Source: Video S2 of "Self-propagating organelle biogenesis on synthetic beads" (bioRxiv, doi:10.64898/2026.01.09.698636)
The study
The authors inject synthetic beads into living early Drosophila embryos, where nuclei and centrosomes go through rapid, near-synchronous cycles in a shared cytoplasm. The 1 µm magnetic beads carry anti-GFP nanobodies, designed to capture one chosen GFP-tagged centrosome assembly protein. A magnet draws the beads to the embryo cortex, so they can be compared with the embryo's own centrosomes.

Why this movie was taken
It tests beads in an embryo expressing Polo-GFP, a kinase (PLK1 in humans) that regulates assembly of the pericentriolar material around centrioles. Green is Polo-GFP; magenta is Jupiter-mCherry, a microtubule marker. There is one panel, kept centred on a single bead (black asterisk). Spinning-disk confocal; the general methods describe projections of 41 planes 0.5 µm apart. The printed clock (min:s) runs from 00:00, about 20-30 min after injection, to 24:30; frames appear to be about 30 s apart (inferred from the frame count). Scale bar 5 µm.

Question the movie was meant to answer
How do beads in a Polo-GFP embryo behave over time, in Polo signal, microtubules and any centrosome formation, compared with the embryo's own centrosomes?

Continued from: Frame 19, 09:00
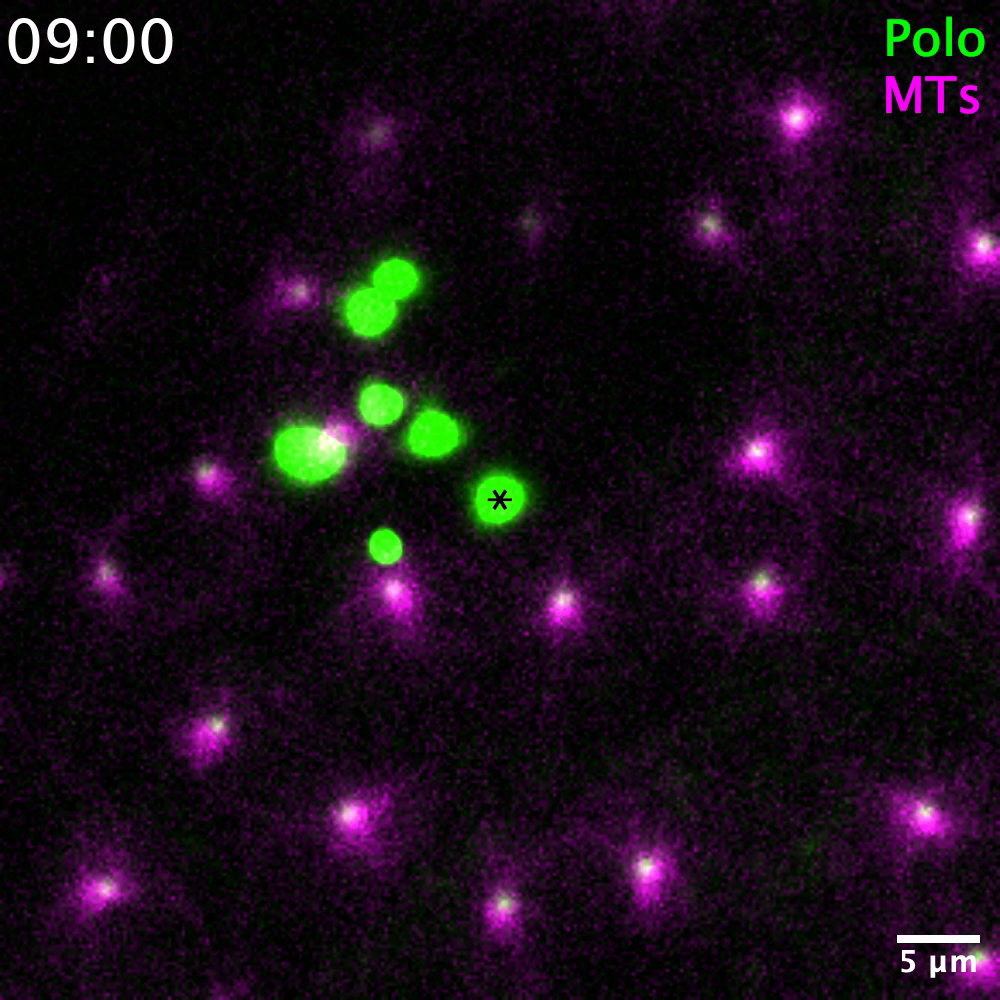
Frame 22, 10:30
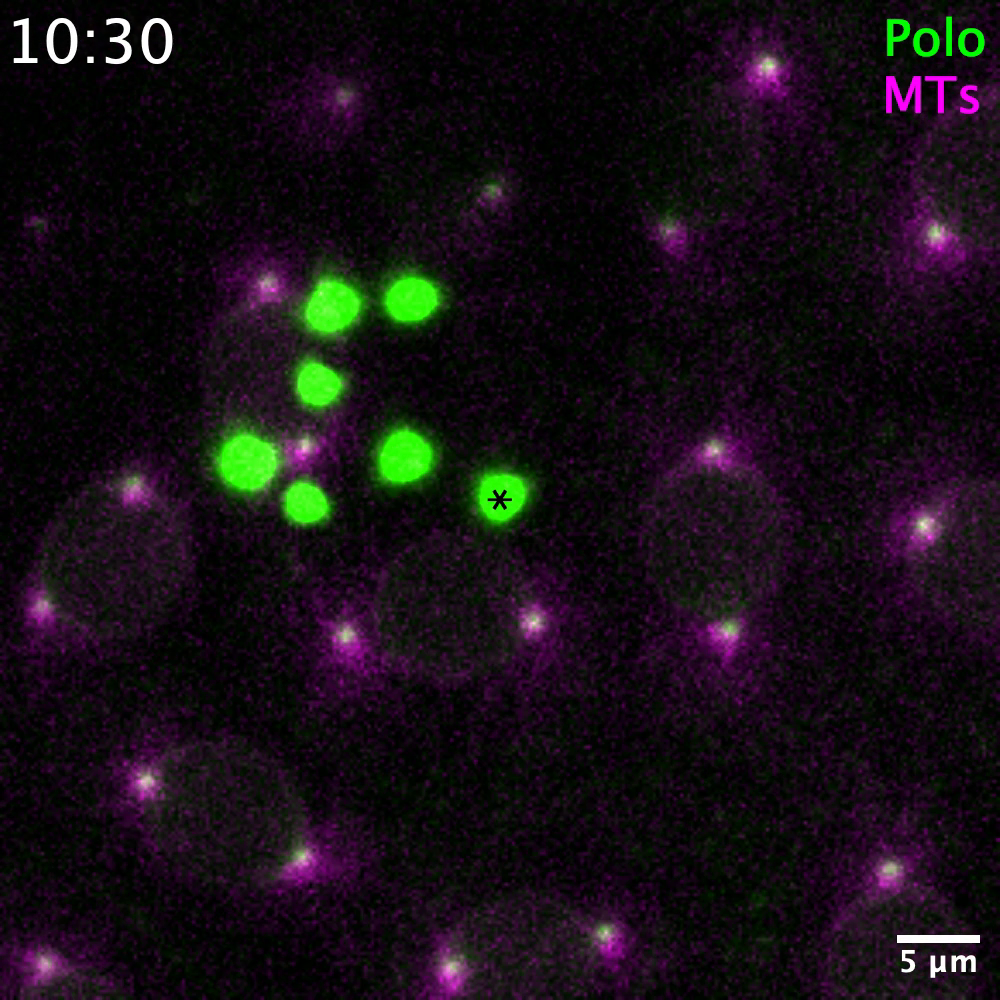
The nuclei have rounded up between fully separated centrosomes and seem to be preparing for another mitosis. Outlines faint at 09:30 became discs about 8-9 µm wide by 10:30, as nuclear Polo rose from background level at 09:00 to a weak, even haze; the microtubule-marker signal over the nuclei barely changed. A similar Polo haze preceded spindle assembly at 01:30, so Polo import has probably begun with the envelope still intact, in late interphase or early prophase. Sister centrosomes now sit on nearly opposite sides of most nuclei: the pair below the marked bead is about 11 µm apart, and the pair to its right widened from 8 to 11 µm. Their asters dimmed, as before the last mitosis.

The aster at the large bead cluster pulled clear of it and now faces its sister across a hazy nucleus, which settles its embryonic identity. The resurfaced bead moved from 2.7 to about 8 µm from its nearby centrosome, so it was not stably tethered. The marked bead lies at a nuclear edge, still without an aster.

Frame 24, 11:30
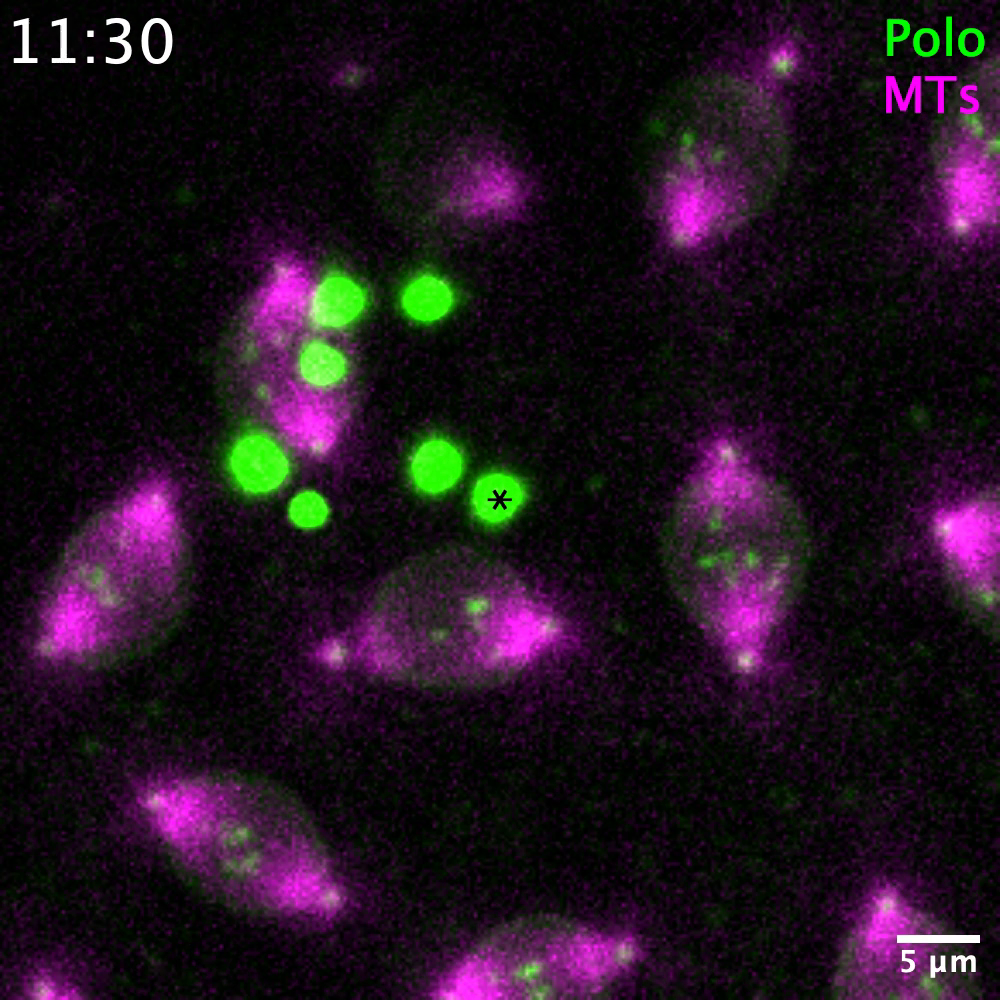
The nuclei have entered a second mitosis, about 9.5 min after the last entry, confirming that the 10:30 discs were close to mitosis. By 11:00 the asters had brightened and Polo had formed small spots inside still-rounded nuclei, probably kinetochores. By 11:30 dense microtubules had pushed into the nuclear regions from the poles, and most nuclei had become lemon-shaped as their poles moved apart (below the marked bead, from about 11 to 13 µm). The Polo haze keeps a sharp outer edge, which fits the fly embryo's known semi-closed mitosis: the envelope opens near the centrosomes while membranes still surround the spindle. Invasion is uneven below the marked bead, where the centrosome lying off the nuclear edge lags behind its sister.

Two beads overlap the spindle forming at the cluster and look paler there, but its microtubules focus on the embryonic poles. The marked bead, now about 4 µm from a neighbouring bead, still has no aster, so a second mitotic entry has not activated its captured Polo either.

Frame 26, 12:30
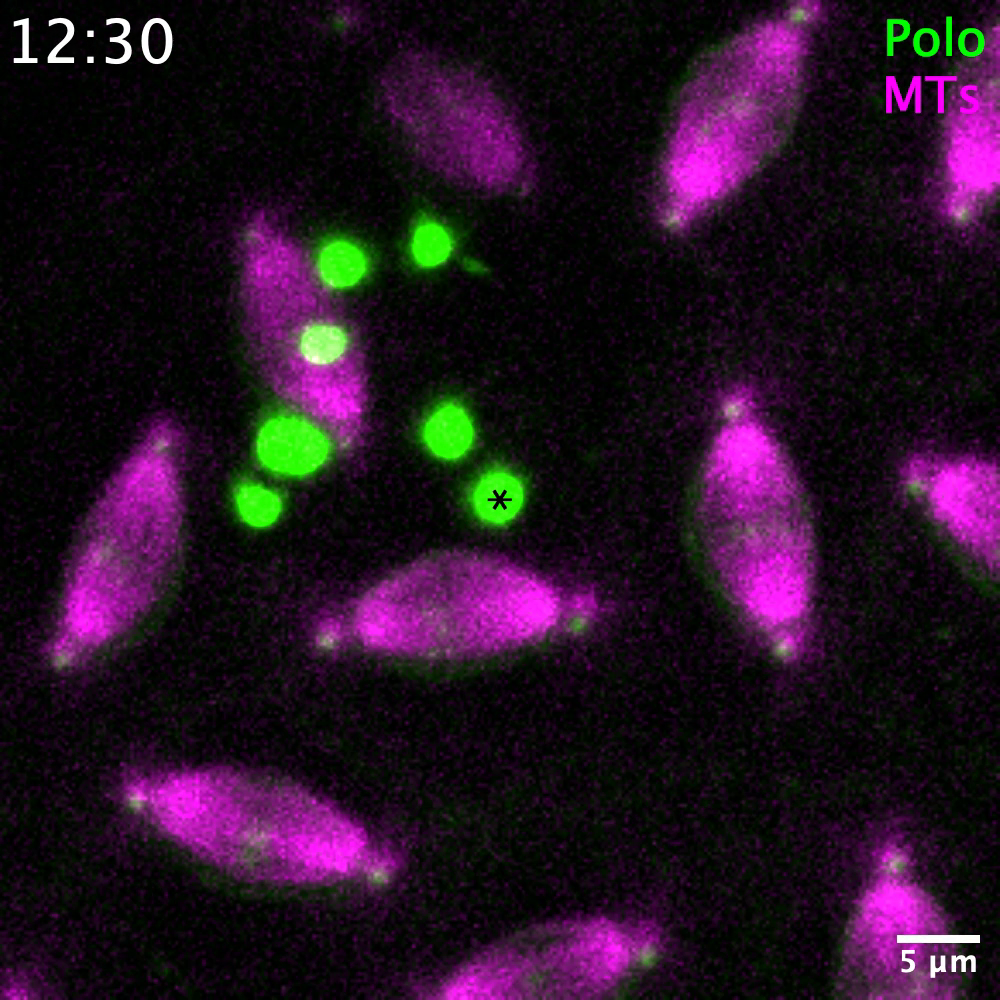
The nuclei have completed bipolar spindles and are probably near metaphase. Microtubules filled most of each nuclear region by 12:00 and formed dense, tapered spindles by 12:30. Poles moved apart steadily, from about 13 to 14 and then 15 µm below the marked bead, with similar growth in other spindles. The lagging half there has caught up, although both centrosomes sit just beyond the dense bundles. The Polo spots, scattered at 11:30, gathered at the spindle centres by 12:00, as expected if kinetochores were congressing, and were dimmer but still visible at 12:30. Faint Polo still edges several spindles, as expected if membrane remnants confine its haze.

At the cluster, one bead lost its pale tint as the spindle narrowed away from it, while the bead still over the spindle stayed pale. Overlap with spindle microtubules therefore explains the tint better than nucleation by the beads. By 12:00 an outlying bead had a short Polo-rich rod, about 2 µm long at 12:30, projecting beside it without microtubule signal. It may be bead debris or shed Polo-rich material, but it is not acting as a centrosome. The marked bead, now about 5 µm from its neighbour, still has no aster despite the vigorous assembly nearby.

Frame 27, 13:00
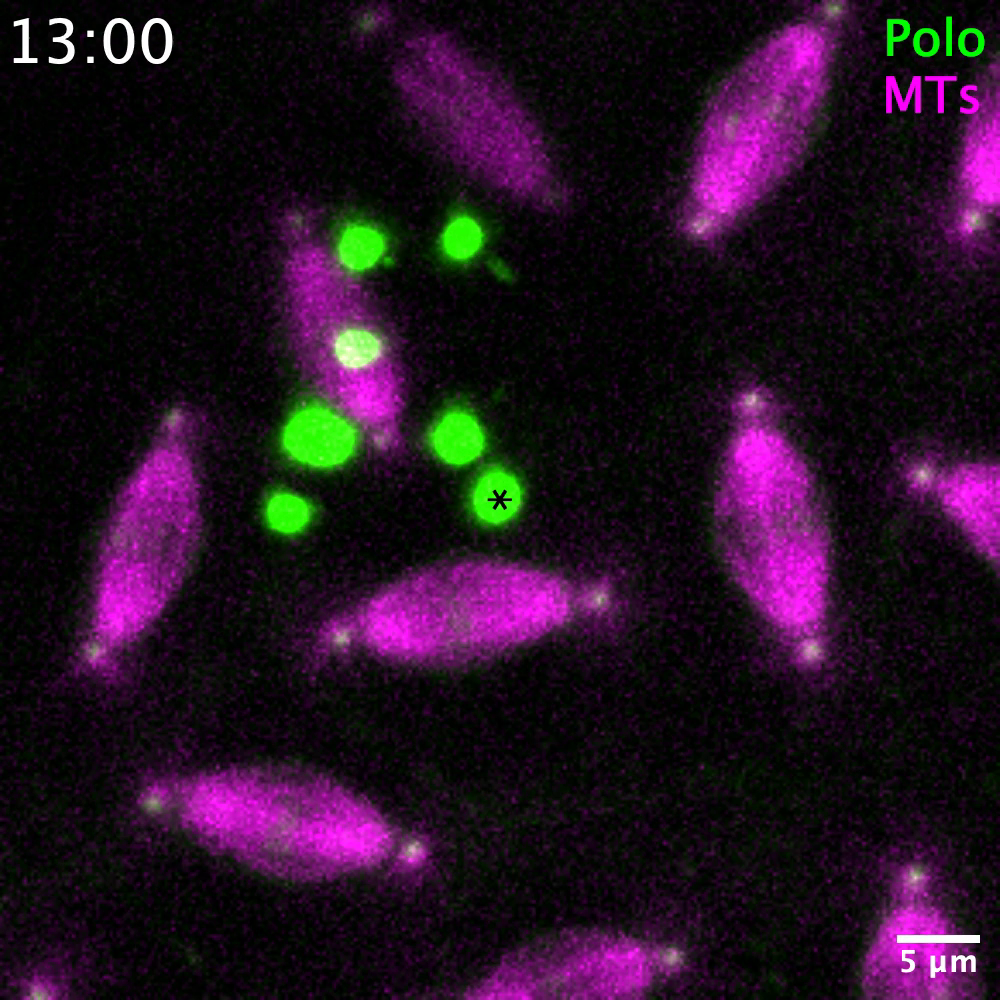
The spindles are settling into a metaphase-like steady state. Pole-to-pole growth has slowed, from about 15.2 to 15.7 µm below the marked bead, with gains of roughly 0.5-0.9 µm elsewhere, while most spindles narrow. None has divided into half-spindles, so anaphase has not visibly begun. Bundling and motor forces probably now nearly balance, but other work suggests that the chromosomes must all be attached correctly before the checkpoint releases anaphase.

Several centrosomes have separated more clearly from the dense bundles, each keeping its Polo focus and small aster. This repeats the loose coupling seen at 04:00. Central Polo has faded further, and the Polo rim is harder to see, perhaps as the nuclear haze disperses.

The marked bead and its neighbour shifted about 1-2 µm relative to the surrounding spindles, so neither appears tethered to them. The marked bead has no aster, and the only pale bead still overlaps the cluster spindle, which runs between embryonic poles.

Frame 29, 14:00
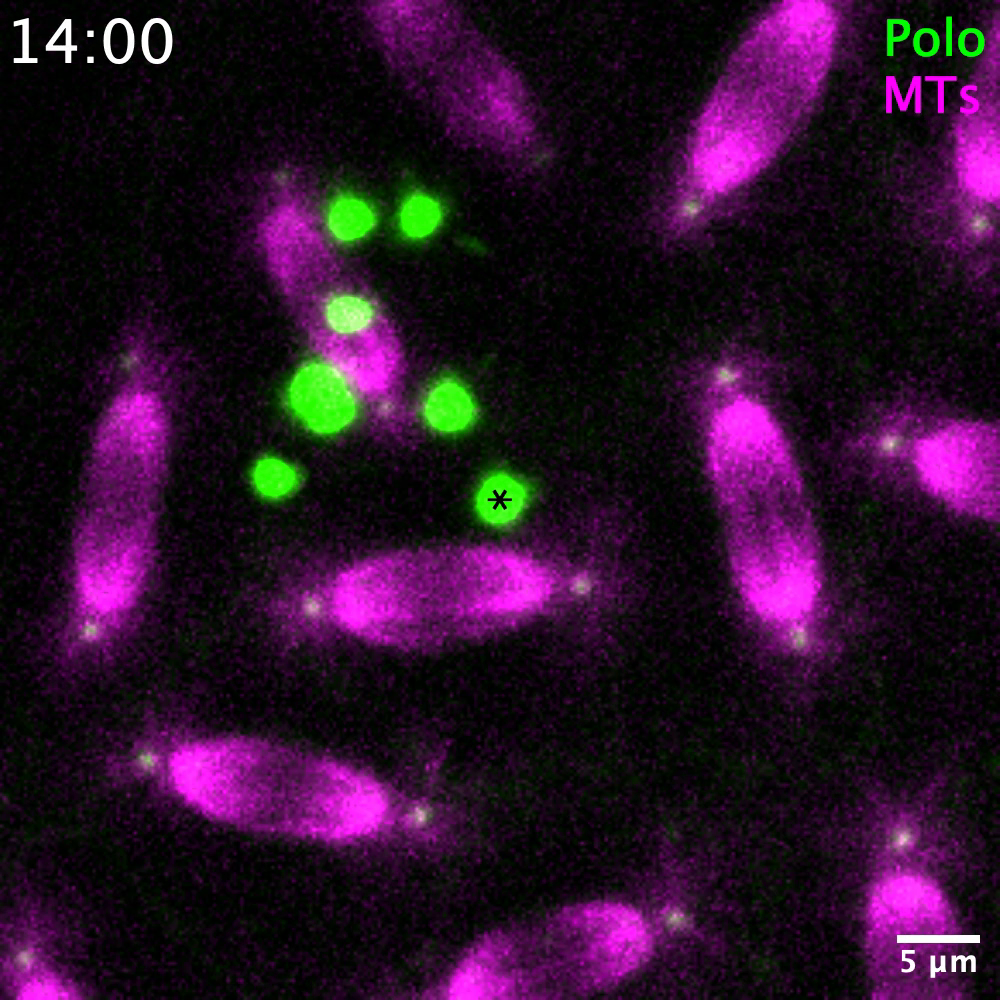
The nuclei are probably starting anaphase. At 13:30 the spindles still bulged as in metaphase; by 14:00 their middles had dimmed clearly and many were parallel-sided, with microtubules concentrated in the halves near the poles. The first division looked like this at 04:30, 9.5 min earlier, matching the interval between mitotic entries. Poles are moving apart slowly, from about 15.7 to 16.3 µm below the marked bead and by roughly 1 µm elsewhere, as expected before strong midzone sliding. Central Polo has largely disappeared, and faint astral microtubules now spread from several centrosomes. No chromosome marker confirms separation.

At the cluster, the spindle has become kinked beside the beads, perhaps because they obstruct it. The large bead has become pale only where it overlaps this spindle, again favouring overlap over nucleation.

The marked bead moved from about 4.4 to 6.3 µm from its neighbour and now lies nearly against a spindle. That spindle still converges on its own poles, so even close proximity has not made the captured Polo a visible microtubule focus.

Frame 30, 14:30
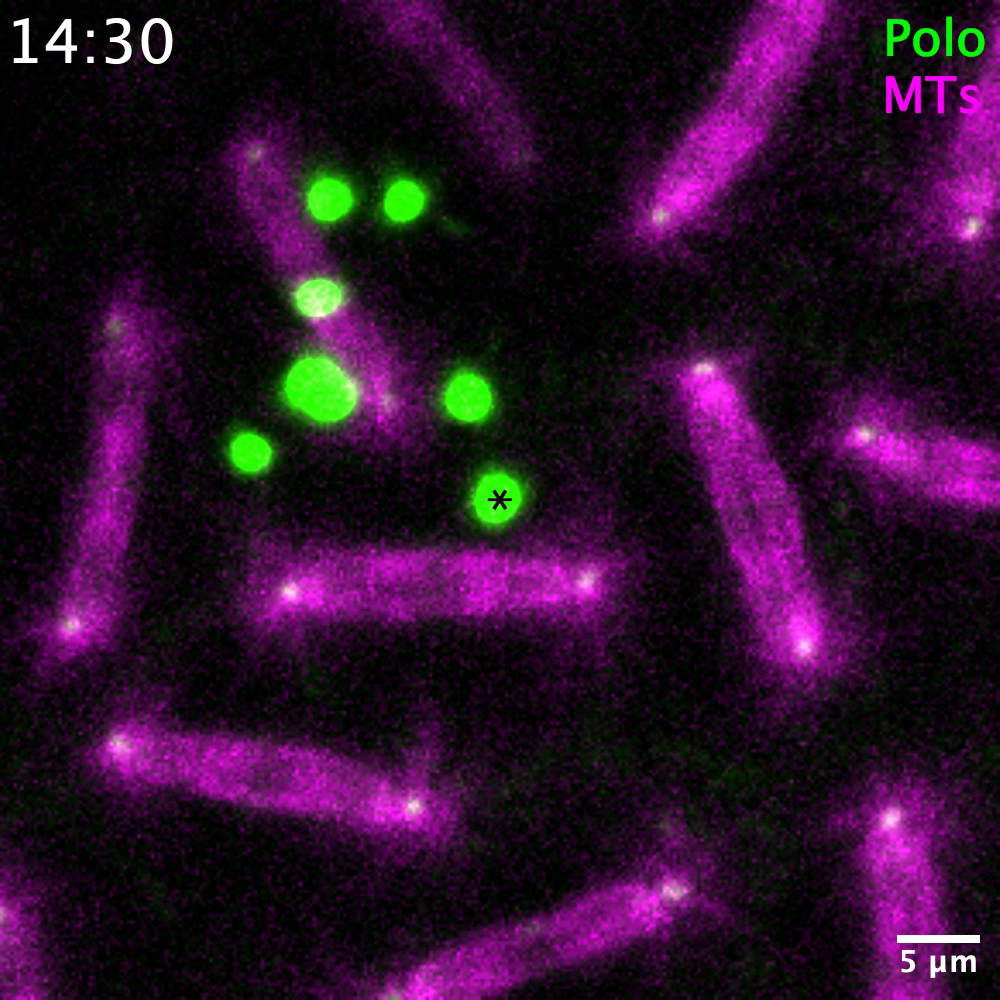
The nuclei are now clearly in anaphase, and their spindles are being remodelled while the poles separate faster. The spindle below the marked bead lengthened from about 16.3 to 17.9 µm in 30 s, and several others gained 1.3-2 µm, as expected if midzone sliding is adding to the force. The broad, parallel-sided spindles have become narrow bands, and their dense polar bundles have thinned so that microtubules are spread more evenly. This fits shortening of kinetochore fibres, leaving mostly interpolar microtubules, though chromosomes are unlabelled. Microtubules now surround the centrosomes, closing the earlier gaps, and asters are spreading. The first division had narrowed in this way at 05:00, 9.5 min earlier, so the two anaphases run on the same schedule.

The cluster spindle lengthened by about 1.9 µm and largely straightened, so any obstruction by the beads was minor.

The marked bead stayed beside its spindle, still without an aster, so its captured Polo is inactive as a microtubule organiser in this second anaphase too.

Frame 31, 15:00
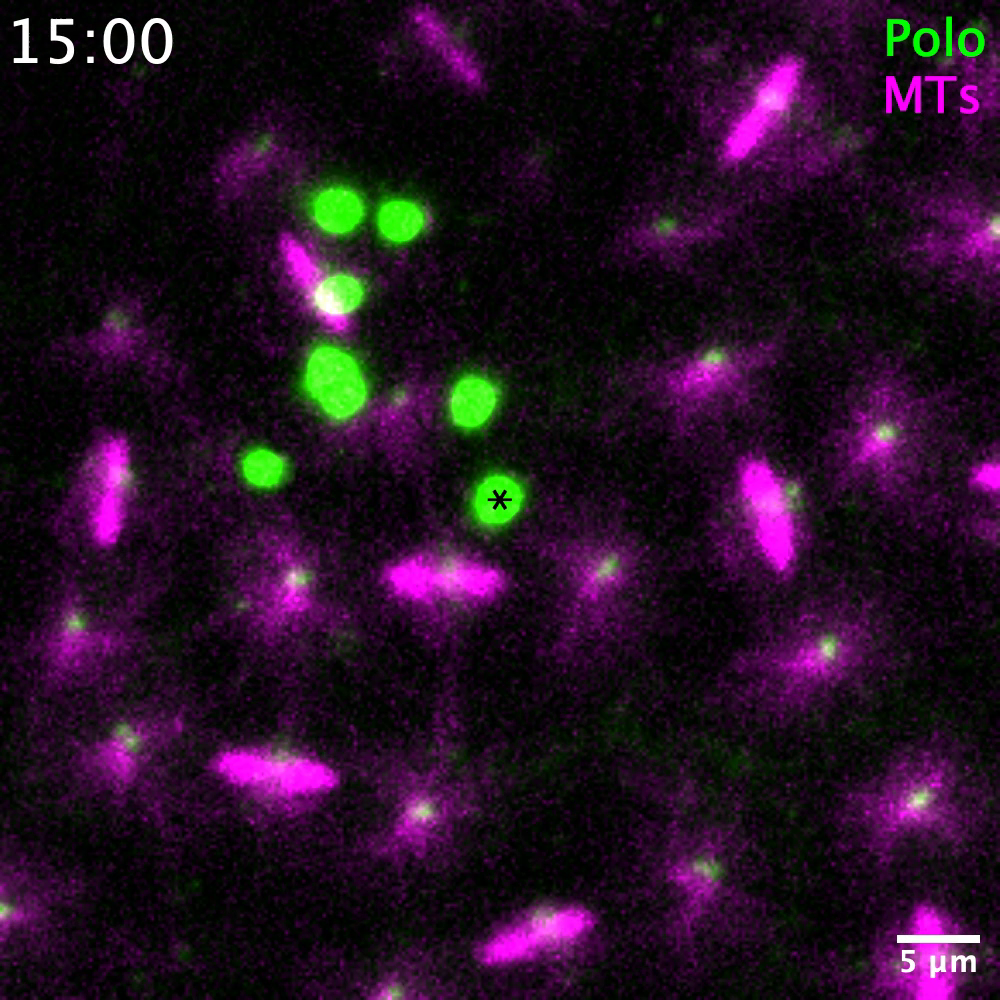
The nuclei have entered telophase: within 30 s the long spindles lost most of their microtubules, leaving compact, intensely bundled central spindles, about 7.5 µm long below the marked bead. Pole separation slowed there, from about 17.9 to 18.7 µm, and most other pairs gained roughly 1 µm or less. This matches 05:30, 9.5 min earlier, but both the pole distances and the midzones are shorter (then about 21 and 8.5-9 µm), so the whole array is scaled down, probably because nuclei are more crowded each cycle.

Polo has reappeared at the middle of nearly every central spindle, as a short bar across it, supporting its relocation to the antiparallel overlap. Its slight sideways offset is shared by the centrosomes, so is probably a shift between channels. Several centrosomal foci look elongated, perhaps centrioles starting to separate.

At the cluster, one bead is now pale only where the compact midzone crosses it, and the large bead lost its tint as the spindle shrank away, strong support for overlap. A faint pale edge on another bead remains unexplained. The marked bead still has no aster.

